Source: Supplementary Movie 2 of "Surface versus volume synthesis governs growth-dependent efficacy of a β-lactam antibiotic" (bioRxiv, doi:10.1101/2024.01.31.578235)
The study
The authors grow E. coli on richer or poorer media, expose it to mecillinam, which inhibits the cell-wall enzyme PBP2 used in elongation, and test how growth conditions and cell geometry affect the response.

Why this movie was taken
It tests a microfluidic mother machine whose growth channels (75 µm long, 1.4 µm wide and high) are flanked by shallow side baths (7 µm wide, 0.5 µm high), leaving lateral space that plain narrow channels lack. Strain RJA002 (MG1655 derivative with constitutive YFP) grows on rich medium, MOPSgluRDM, in BSA-coated channels. The greyscale signal appears to be YFP fluorescence, marking the cells. One field with several channels; images every 5 min; clock in hours:minutes, 00:00 to 16:10. Mecillinam (1.5 µg/ml) is added at 10 h; a label gives the condition. Some frames are repeats. No scale bar.

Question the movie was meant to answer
How do the shape, growth and fate of cells in these channels compare before and after mecillinam?

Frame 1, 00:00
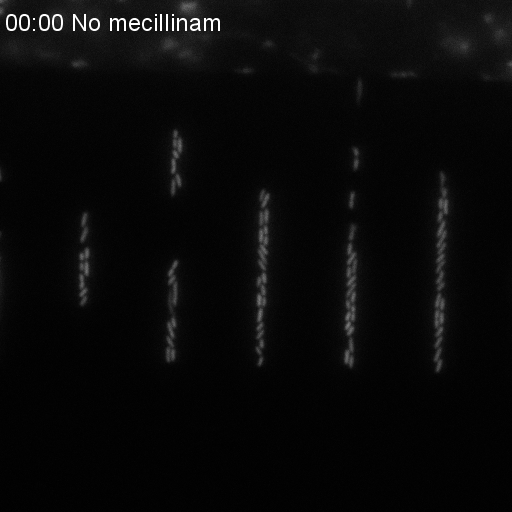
Each bright rod is an E. coli cell whose cytoplasm is filled with constitutive YFP, so the signal reports cell outline and, if it is lost abruptly, probable lysis. From other work, the rod shape depends on two wall-building machines: the elongasome (MreB, RodA and the transpeptidase PBP2) inserts peptidoglycan along the side wall, while the FtsZ-organised divisome, with PBP3, builds the septum. Mecillinam blocks PBP2 alone, so cells can go on making mass and some wall but lose control of width. The experiment asks what becomes of such cells when the channel leaves them lateral space. The side baths, at 0.5 µm high, are probably too shallow for normal rods to enter, yet they let medium reach cells deep in the channel.

At time zero, without drug, the cells are uniformly short, slim rods, apart from an occasional longer one. They lie tilted or two abreast, so they are clearly narrower than the 1.4 µm channel. For rich medium this is small, and they may have been loaded from a dense, slow-growing culture and not yet reached full size. Lines of cells reach the closed ends of most channels, but gaps remain and the stretches near the feeding trench are mostly empty, so growth has not yet filled the channels. A single frame cannot show growth rate.

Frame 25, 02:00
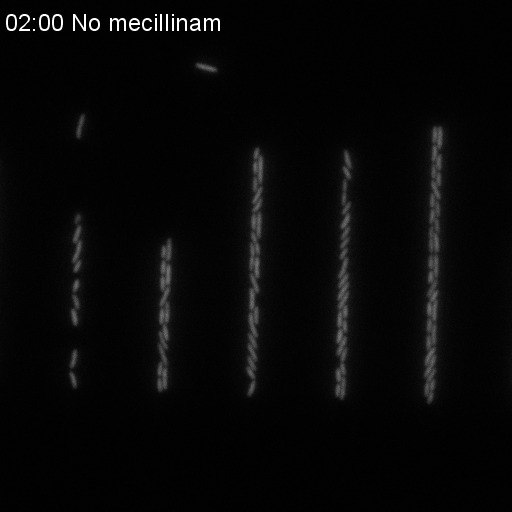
The cells appear to be emerging from lag: they take up medium and add mass and wall, but slowly at first, and they have not yet reached the pace expected in rich medium. Steady fast growth, with doublings every 20 to 30 min, would have overfilled these channels within two hours. Instead, the fuller files lengthen by only about 40%, and the sparse file beside the emptiest channel barely extends until the last 40 min, then becomes longer and densely paired. Cells now look slightly longer than at the start. One stuck in the feeding trench lengthens clearly over an hour without visibly dividing, consistent with size increasing ahead of division.

File length is an imperfect growth measure because loose cells near the mouths slide and disappear, and single files repack two abreast. The trench population vanishes between 00:40 and 01:00, probably flushed out by flow rather than lysed. Rods stay straight and slim, and none visibly enters a side bath.

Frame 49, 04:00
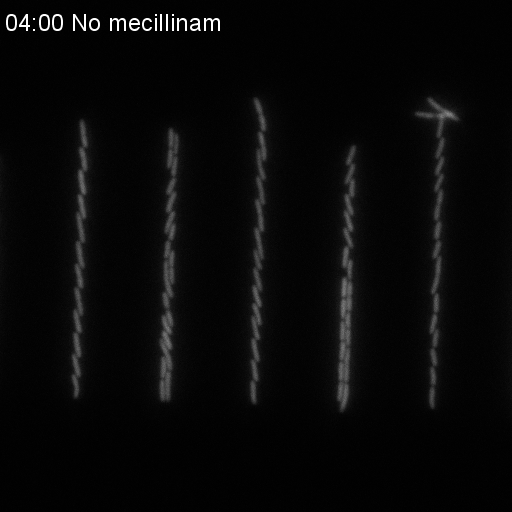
The cells have moved from lag into fast growth: the sparsest channel goes from scattered cells to an unbroken file in about 40 min, and the shorter neighbouring file reaches the mouth region over the same period. Some of that extension comes from loose cells sliding along the channel and paired cells shifting into single file, so it overstates the biomass gained. The trench cell is a cleaner guide. It lengthens steadily, is an end-to-end pair by 02:40, a single short cell again from 02:55 and another pair by 03:20, consistent with repeated division and loss of a daughter to flow. Its length now doubles in about 35 to 40 min, much faster than in the previous hour but slower than the 20 to 30 min I expected for rich medium.

From about 02:40, file length stops tracking growth, because new cells push older ones out of the mouths; a few lodge crosswise at one mouth. Cells are now longer, consistent with the larger size of fast-growing E. coli, yet still straight and narrow, so PBP2-dependent elongation appears intact. Most files are now single, perhaps because longer, slightly wider rods pair less easily, although two channels keep cells two abreast at their closed ends. None visibly enters a side bath.

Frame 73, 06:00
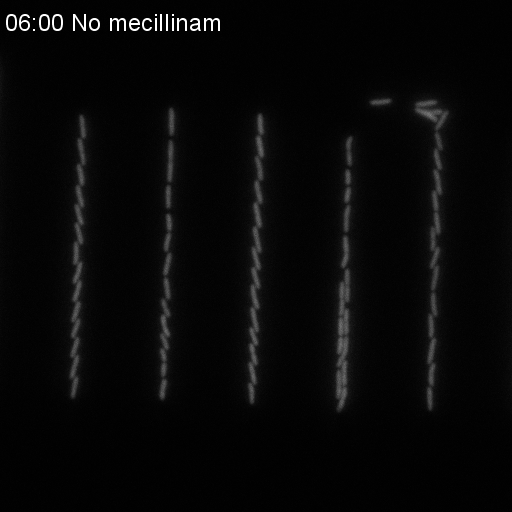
The cells are still growing fast without drug, and in one channel the new biomass fills space faster than cells leave. Between 04:20 and 05:00 that file goes from paired in its deeper part to two abreast almost throughout, weakening my suggestion that larger, fast-growing rods no longer pair readily.

Crowding then probably builds up pressure. From 05:00 rods near the closed end lie obliquely, poking beyond the channel's usual width, and by 05:25 the two deepest rods have been pushed past the usual closed end. There they are about a quarter dimmer than the file behind them, as a shallower space would make them, so normal rods can probably be forced into space as thin as the baths, which I had thought unlikely. Pairing is lost first near the mouth, from 05:25, then throughout by 06:00, leaving every cell in single file. Roughly half the cells have gone, including those beyond the closed end, most likely squeezed or slid out, since nothing suggests lysis.

An unusually long cell lengthens within this file from about 04:20 without dividing, bends out of the mouth by 05:00 and is gone by 05:20, perhaps a spontaneous filament with delayed division. The other files keep near-constant length, growth balancing outflow, and rods stay slim, indicating intact width control.

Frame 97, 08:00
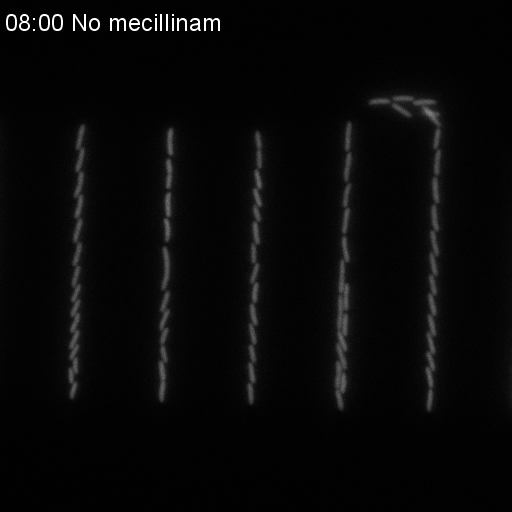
The cells have settled into balanced growth without drug: they keep making mass and dividing, and the open mouths remove the surplus, so the files shift by about a cell or two but show no net lengthening. Growth continues despite this apparent stasis. The lone trench cell lengthens smoothly by roughly a third in 20 minutes, is an end-to-end pair by 06:35, loses one daughter by 06:40, then repeats this and is paired again by about 07:10. Its gradual lengthening and in-place division suggest one lineage rather than cells swapped by flow, with length doubling in about 40 minutes, as it did earlier. Rods lodged at the neighbouring mouth lengthen and shorten in step, perhaps as recent relatives.

Both packing states persist. The file that earlier lost its pairing stays single, while another remains largely paired at its closed end, loosening as some rods tilt. Packing probably reflects crowding history more than growth rate. Rods remain slim, with none visibly swelling, lysing or entering a bath, a stable pre-drug baseline. One unusually long rod at 08:00 may be late to divide.

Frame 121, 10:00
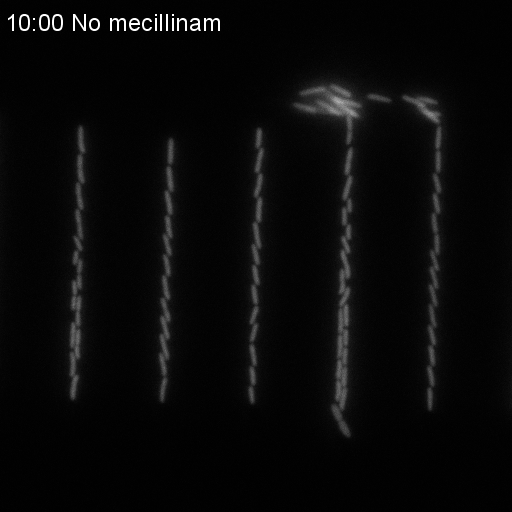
The cells keep growing without drug, and crowding again exceeds outflow in the channel that was paired at depth. Its pairing spreads almost to the mouth by 09:00, then recedes as rods spill out and pile up in the trench by 09:20. Brighter spots there are probably overlapping cells, not higher YFP expression. Pressure acts inward too, as it did earlier in another channel: the deepest rod works past the usual closed end from about 08:45, lies wholly beyond it by 09:20, and is two in line by about 10:00, apparently by dividing there. It is about 30% dimmer than the file behind it, as expected in a shallower space, so a normal rod forced beyond the channel can still grow and divide.

Another file packs more obliquely by 08:40, then pairs from its deep end, again pointing to crowding. The long rod seen at 08:00 splits by about 08:25 into two daughters that are themselves long and move toward the mouth, consistent with late division. Cells remain slim rods without evident lysis, so PBP2-dependent width control looks intact as mecillinam is due.

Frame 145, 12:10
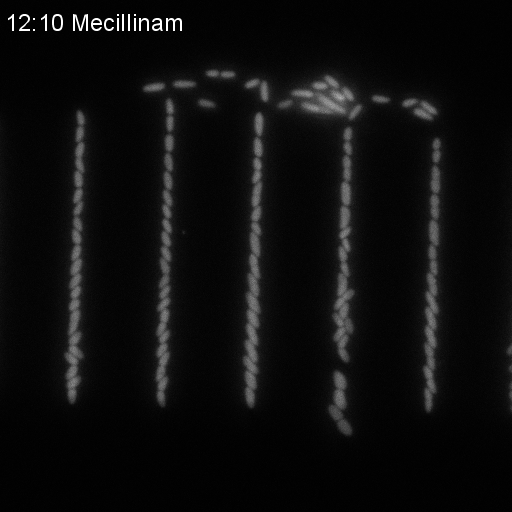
Mecillinam is now uncoupling growth from rod-shape control: the cells still make mass and divide, but become short, stout ovals about half again as wide as before drug. The label changes between 10:25 and 10:40, and cells are still slim at 10:50. They shorten by 11:30 and are plainly wider by 11:50, in channels and trench alike, so confinement is not needed for the change. The delay fits how PBP2 inhibition would work: it leaves the existing rod-shaped wall in place, and shape changes as cells grow and divide without normal side-wall elongation.

Division clearly persists. The cell wedged past one closed end is succeeded by two by 12:10, and trench cells form short doublets, so the divisome probably still works. Brighter cells are probably thicker, with more YFP in depth.

Side-by-side pairing loosens by 11:10, before obvious swelling; greater width now probably hinders its return. Some deep cells zigzag beyond the usual channel width, perhaps into the bath edges. Among them, one swollen, tapering cell disappears between 12:05 and 12:10, leaving a gap while the cells on both sides stay. It had no clear way out, so it probably lysed, perhaps the first envelope failure, although no fading remnant is left to confirm it.

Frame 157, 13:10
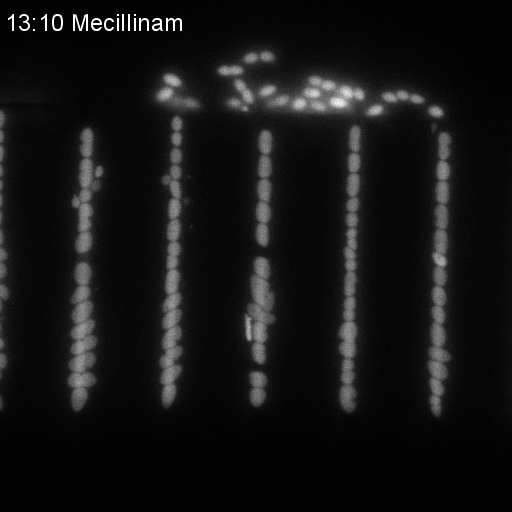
The cells keep adding mass after PBP2 inhibition but hold their width less and less, and now spread beyond the channel's lateral limits. Many become about half again as wide; scaled against the 75 µm channels, they are now wider than 1.4 µm even allowing for blur, so they probably bulge into the baths or deform the walls. Deep cells turn crosswise, most clearly in one file by 12:50. Some are two-lobed, suggesting division continues, as do rounded doublets in the trench.

Isolated cells are also beginning to fail. At 12:20 to 12:25, in three files, a single cell dims abruptly between intact neighbours and is gone within five to ten minutes. Two compressed crosswise cells, until then brighter than their neighbours, do the same at 12:50 and 12:55 and fade in place, opening the gaps seen in two files by 13:10. Cells trapped in line could hardly leave, so lysis through a breached envelope is likelier than displacement.

From 12:20, smaller bodies also appear beside the files, often dimmer, probably cells squeezed into the shallow baths. Several vanish as one file recedes from its mouth by 13:00. By 13:10 the cell beyond a closed end is gone, and a thin, bright rod, perhaps a compressed or damaged cell, lies beside a file.

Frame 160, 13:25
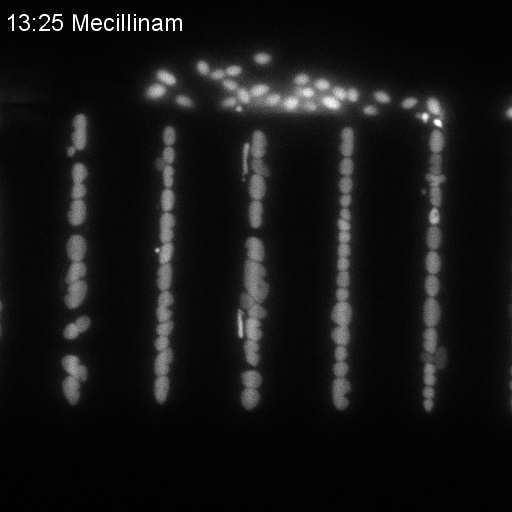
Lysis now takes several neighbouring cells at once, where earlier failures were single cells. In one file, several of the tightly stacked, crosswise cells near the closed end disappear between 13:15 and 13:20, while the cells on both sides remain. Cells trapped there could hardly leave past intact neighbours, so lysis is by far the likelier explanation. A faint haze in the new gap, gone by 13:25, fits released cytoplasm. Without balanced side-wall synthesis, the widened wall probably bears more turgor-driven tension.

Another file shows a different disturbance: some cells dim and spread sideways by 13:15, and by 13:25 small bright bodies lie at its mouth. Dimming may mean cytoplasm flattening into the shallow baths or leaking. The thin bright rod persists and a second appears elsewhere by 13:25, perhaps compressed cells or dense remnants.

Damage is uneven: one file remains continuous with many narrower cells, so local width and crowding may affect survival.

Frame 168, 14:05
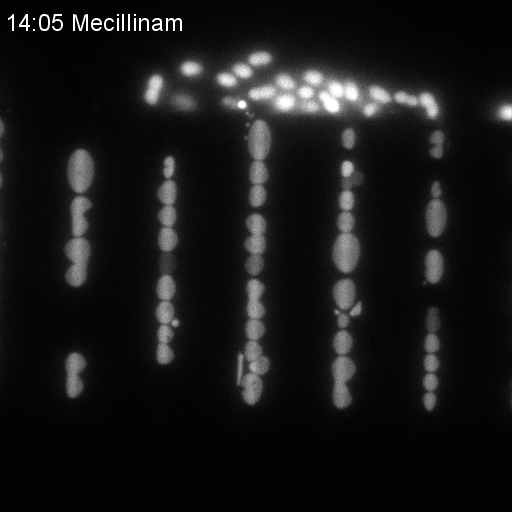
Lysis is now recurrent, while survivors keep growing and swell into large ovoids. In several files single cells or small groups lose their YFP within about five to ten minutes between neighbours that stay. Some pass through a dim stage, probably as the envelope fails and cytoplasm leaks, though one dim deep cell persists from 13:40 to 14:05, so dimming need not mean immediate rupture. Cells at one closed end vanish between 14:00 and 14:05, where escape is unlikely.

Among survivors, one cell widens by about a third while moving toward the mouth, probably pushed by growth behind it, and the largest are now several micrometres wide, clearly occupying the lateral space. Between them, small cells are flattened crosswise and apparently squeezed sideways.

One thin bright rod gives way to specks, suggesting fragmentation, but another lengthens from 13:45 to 14:05, so some may be live, compressed cells. Most trench cells persist, brighter and stouter. The previously continuous file now loses cells too, so its narrower cells are not fully protected.

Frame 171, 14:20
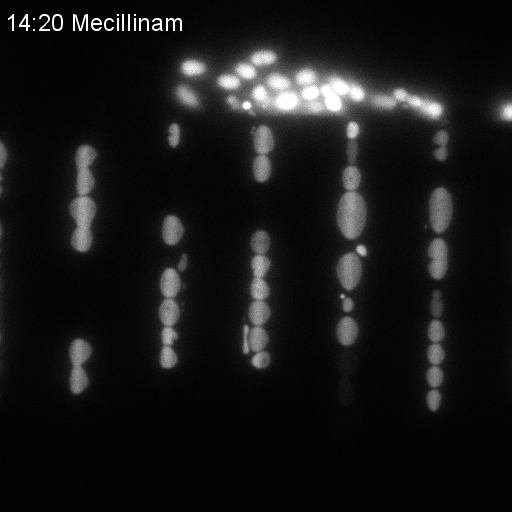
The mecillinam-treated cells are still growing at close to their earlier pace, even as envelopes fail around them. Two of the largest ovoids gain about a third in projected area in 15 minutes without visibly dividing. If the ceiling fixes their depth, that matches the roughly 40-minute doubling inferred before drug. A neighbouring cell becomes clearly two-lobed, so constriction probably continues in some cells.

Failure now shows intermediate stages. A doublet at one closed end is intact at 14:10, dim at 14:15 and a faint ghost at 14:20, still in place. This suggests cytoplasm leaking from an envelope that briefly keeps its form, rather than an instant burst. Both lobes fade together, probably because septation is incomplete and they share cytoplasm. Two adjacent mid-file cells fade similarly, and another pair is reduced to ghosts by 14:10. Two large mouth cells also vanish, but could have been expelled.

Another dim cell stays equally dim throughout, so partial YFP loss is not always progressive. The narrower cells beyond it survive.

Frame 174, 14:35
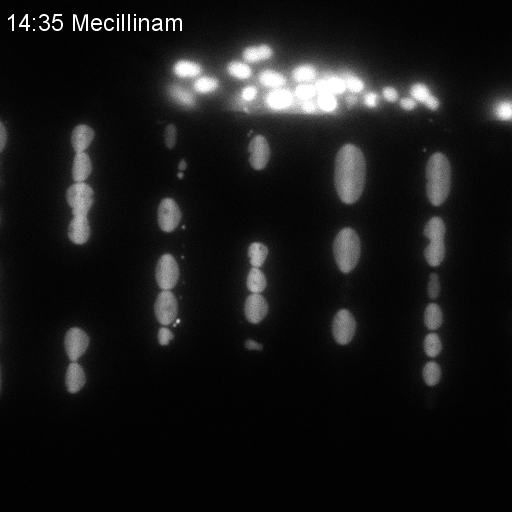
The survivors keep enlarging while lysis spreads. The largest ovoid gains about a third in projected area by 14:35, mostly in length and only slightly in width. The walls or ceiling may now resist further widening, although residual side-wall insertion could contribute. Some large cells stay notched on one side without separating, probably because a partial FtsZ arc constricts only part of an over-wide circumference.

Losses are clearest where escape is difficult. One file loses its deepest cell by 14:30; in another, a cell beside a thin bright rod disappears by 14:25, then the rod goes and the end cell collapses to a remnant by 14:30. The deepest of the narrow cells noted as surviving dims at 14:30 and is a ghost at 14:35, so small size only delays failure at best. The persistently dim cell in that file does not enlarge while its neighbours do, suggesting damage and growth arrest without immediate lysis. Losses near the mouths could be expulsion.

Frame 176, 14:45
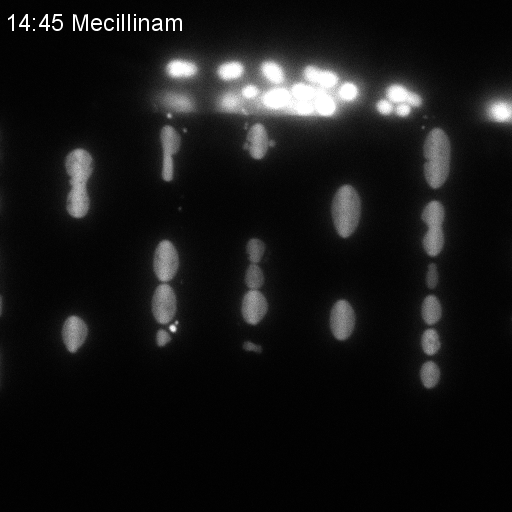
Surviving cells keep enlarging, even the small ones at the deep end of the right-hand file, next to the end cell's fading ghost. They gain roughly 20% in projected area over 10 minutes, near the pre-drug pace. The ovoid at that file's mouth gains a one-sided notch, probably partial constriction.

Two adjacent mid-file cells dim together by 14:40, yet keep their outlines at 14:45 while the cell behind them enlarges. They probably lost some cytoplasm through a limited, perhaps resealed leak. Elsewhere a cell's side lobe at 14:40 becomes a broad body with a narrow tail by 14:45. That is too fast for ordinary growth; a weakened envelope may be yielding and spreading into the channel and bath, although displacement could have reshaped it.

The largest ovoid disappears from its mouth between 14:40 and 14:45 as cells behind it and in two other files jump mouthward and trench cells rearrange, favouring expulsion, perhaps by a flow disturbance. One deepest cell vanishes behind an intact neighbour, favouring lysis.

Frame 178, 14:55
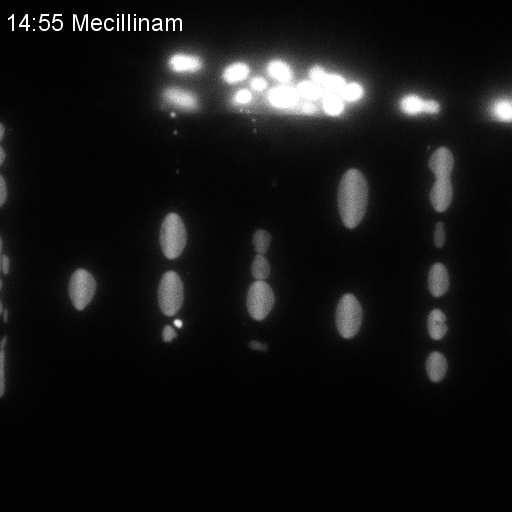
Growth now separates intact cells from leaking ones. The bright ovoids in every file, including the small end cell of the right-hand file, gain roughly 15 to 25% in projected area over 10 minutes, mainly in length, so mass synthesis continues five hours after PBP2 inhibition. The two cells that dimmed together at 14:40 keep their outlines but do not enlarge, and neither does the dim cell in the right-hand file, so a leak may seal or persist without lysis yet probably costs the metabolites or turgor that growth needs.

The mouth-most cells of four channels vanish together by 14:50 without ghosts, while cells behind them slide mouthward and trench cells rearrange. This favours another flow disturbance over simultaneous lysis, so these losses should not be counted as drug deaths.

In the right-hand file, the two-lobed cell lengthens without separating. A smaller, still-growing cell has dark interior spots, then a cleft at one side: perhaps membrane vacuoles, known in other rounded E. coli, or uneven constriction.

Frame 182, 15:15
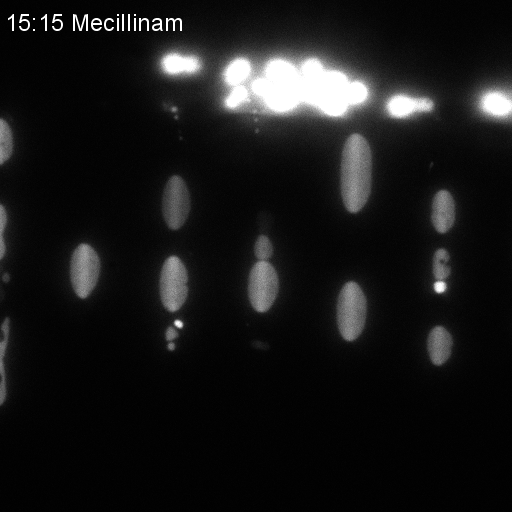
Intact ovoids still make mass near the pre-drug pace: those in every file, including the right-hand end cell, gain roughly 30 to 50% in projected area in 20 minutes, mostly as length. Size does not guarantee integrity, though. The mouthward ovoid of one file dims abruptly by 15:10, keeps its outline and stops enlarging, again linking leakage to growth arrest.

The pair that dimmed together at 14:40 now diverges. Its mouthward member fades stepwise to a faint ghost by 15:15 while its partner persists without enlarging, so a leak can be slow yet lethal, and the two probably no longer share cytoplasm.

In the right-hand file, the spotted cell narrows as a small, intensely bright body appears at its deep pole from 15:10. It may be extruding a membrane bleb through a wall defect; condensed cytoplasm could explain the brightness. This favours envelope damage over my alternative of uneven constriction. The two-lobed cell is gone by 15:05 and the dim cell by 15:10, probably expelled, though lysis is possible.

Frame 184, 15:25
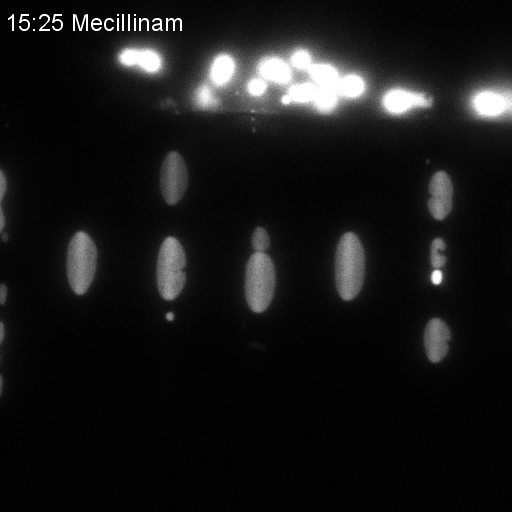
Intact cells keep making mass and now renew their attempts at division, but the septum starts on only one side. The bright ovoids lengthen by 12 to 19% in 10 minutes with little widening. Three of them, the large ovoid in the second full file and the mouthward and end cells of the right-hand file, gain or deepen a one-sided notch. Partial FtsZ arcs probably still direct PBP3-dependent wall synthesis but cannot encircle these broad cells.

Damaged cells do not grow: the dimmed ovoid keeps its size while sliding mouthward, and the spotted cell keeps its cleft and bright polar body without lengthening, consistent with an arrested, leaky envelope.

A trench doublet, sharp at 15:20, is a dim, diffuse patch by 15:25, so lysis probably also occurs without channel confinement, although defocus is possible. The largest ovoid has reached its mouth by 15:20, then vanishes without a ghost as the cell behind jumps mouthward, favouring expulsion.

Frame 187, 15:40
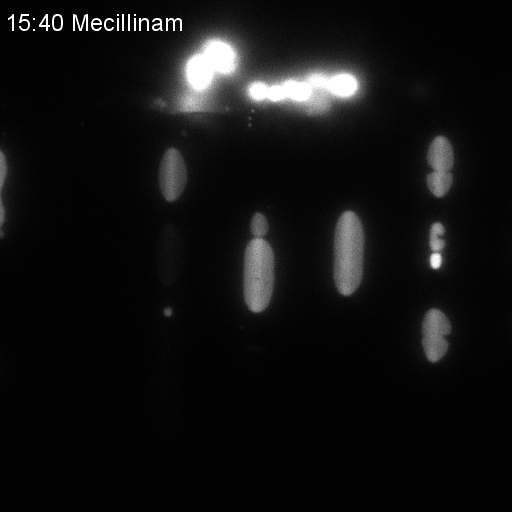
Growth, division and envelope failure now run side by side, and attempting to divide does not protect a cell. The notched ovoid in the second full file dims by 15:30, stops lengthening, holds its outline through 15:35 and is a faint ghost by 15:40: a partial leak, then near-complete loss of cytoplasm. The notch may be a weak point, but no rupture site is visible. The lone ovoid in the leftmost full file stops lengthening and forms a small polar bleb at 15:30, then is gone by 15:35 while trench cells largely stay put, favouring rapid lysis over expulsion.

Intact ovoids lengthen by 22 to 25% in 15 minutes. In the right-hand file both notched cells become indented on opposite sides, so septation is not confined to one side, as I had suggested; partial FtsZ arcs may extend or join. The previously dimmed ovoid and the spotted cell still do not grow.

A sharp cell at 15:30 where the trench doublet had blurred weakens my lysis reading; defocus is likelier.

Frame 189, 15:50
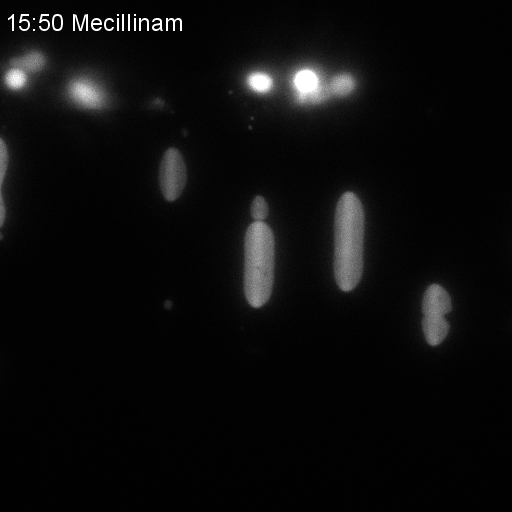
The intact cells keep turning mass into length although PBP2 is blocked, while the damaged ones stay arrested. The two longest ovoids and the right-hand end cell lengthen by about 16 to 18% in 10 minutes with almost no widening, which corresponds to doubling in roughly 45 minutes. The longest pair now look straight-sided, so confinement probably channels diffusely inserted wall into length; this need not mean that elongasome control has recovered. The end cell stays indented on both sides without separating, so constriction may be progressing slowly or stalled.

The previously dimmed ovoid neither lengthens nor bursts, and the small cell capping the third file's ovoid is carried mouthward without enlarging. The faint ghost behind the dimmed ovoid is gone by 15:45, its last YFP probably lost.

In the right-hand file the mouthward notched cell disappears by 15:45 as the spotted cell jumps mouthward, cleft and bright body unchanged; it too is gone by 15:50. Trench cells rearrange both times and no ghosts remain, favouring expulsion over lysis.

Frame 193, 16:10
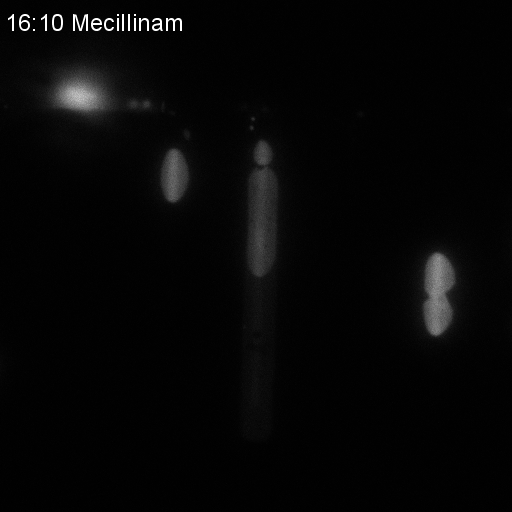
A lysis is caught in progress. The third file's ovoid lengthens by about 28% between 15:50 and 16:05, then by 16:10 dims to less than half its brightness, stops growing and keeps its outline, while faint YFP fills the channel from its deep pole to the closed end. Its envelope has probably breached, and the remaining body plugs the mouthward side, trapping released cytoplasm. The released YFP works as a cast of the space: brightest along a central strip, the deeper channel, dimmer to either side, the shallow baths, and reaching past where the files used to end, where rods were earlier wedged. The cast is about as wide as the cell, roughly 7 to 8 µm by channel scale, so the baths' outer walls probably set the width at which ovoids stop widening.

The right-hand end cell lengthens by about 34% in 20 minutes and its waist deepens, so septation is progressing rather than stalled, though the lobes remain joined. The dimmed ovoid and the small cap cell still do not grow.

The fourth file's ovoid vanishes by 15:55, leaving a new bright body and ring-like material near its mouth; expulsion and rupture both fit. Six hours after mecillinam, growth continues in intact cells, but few remain.

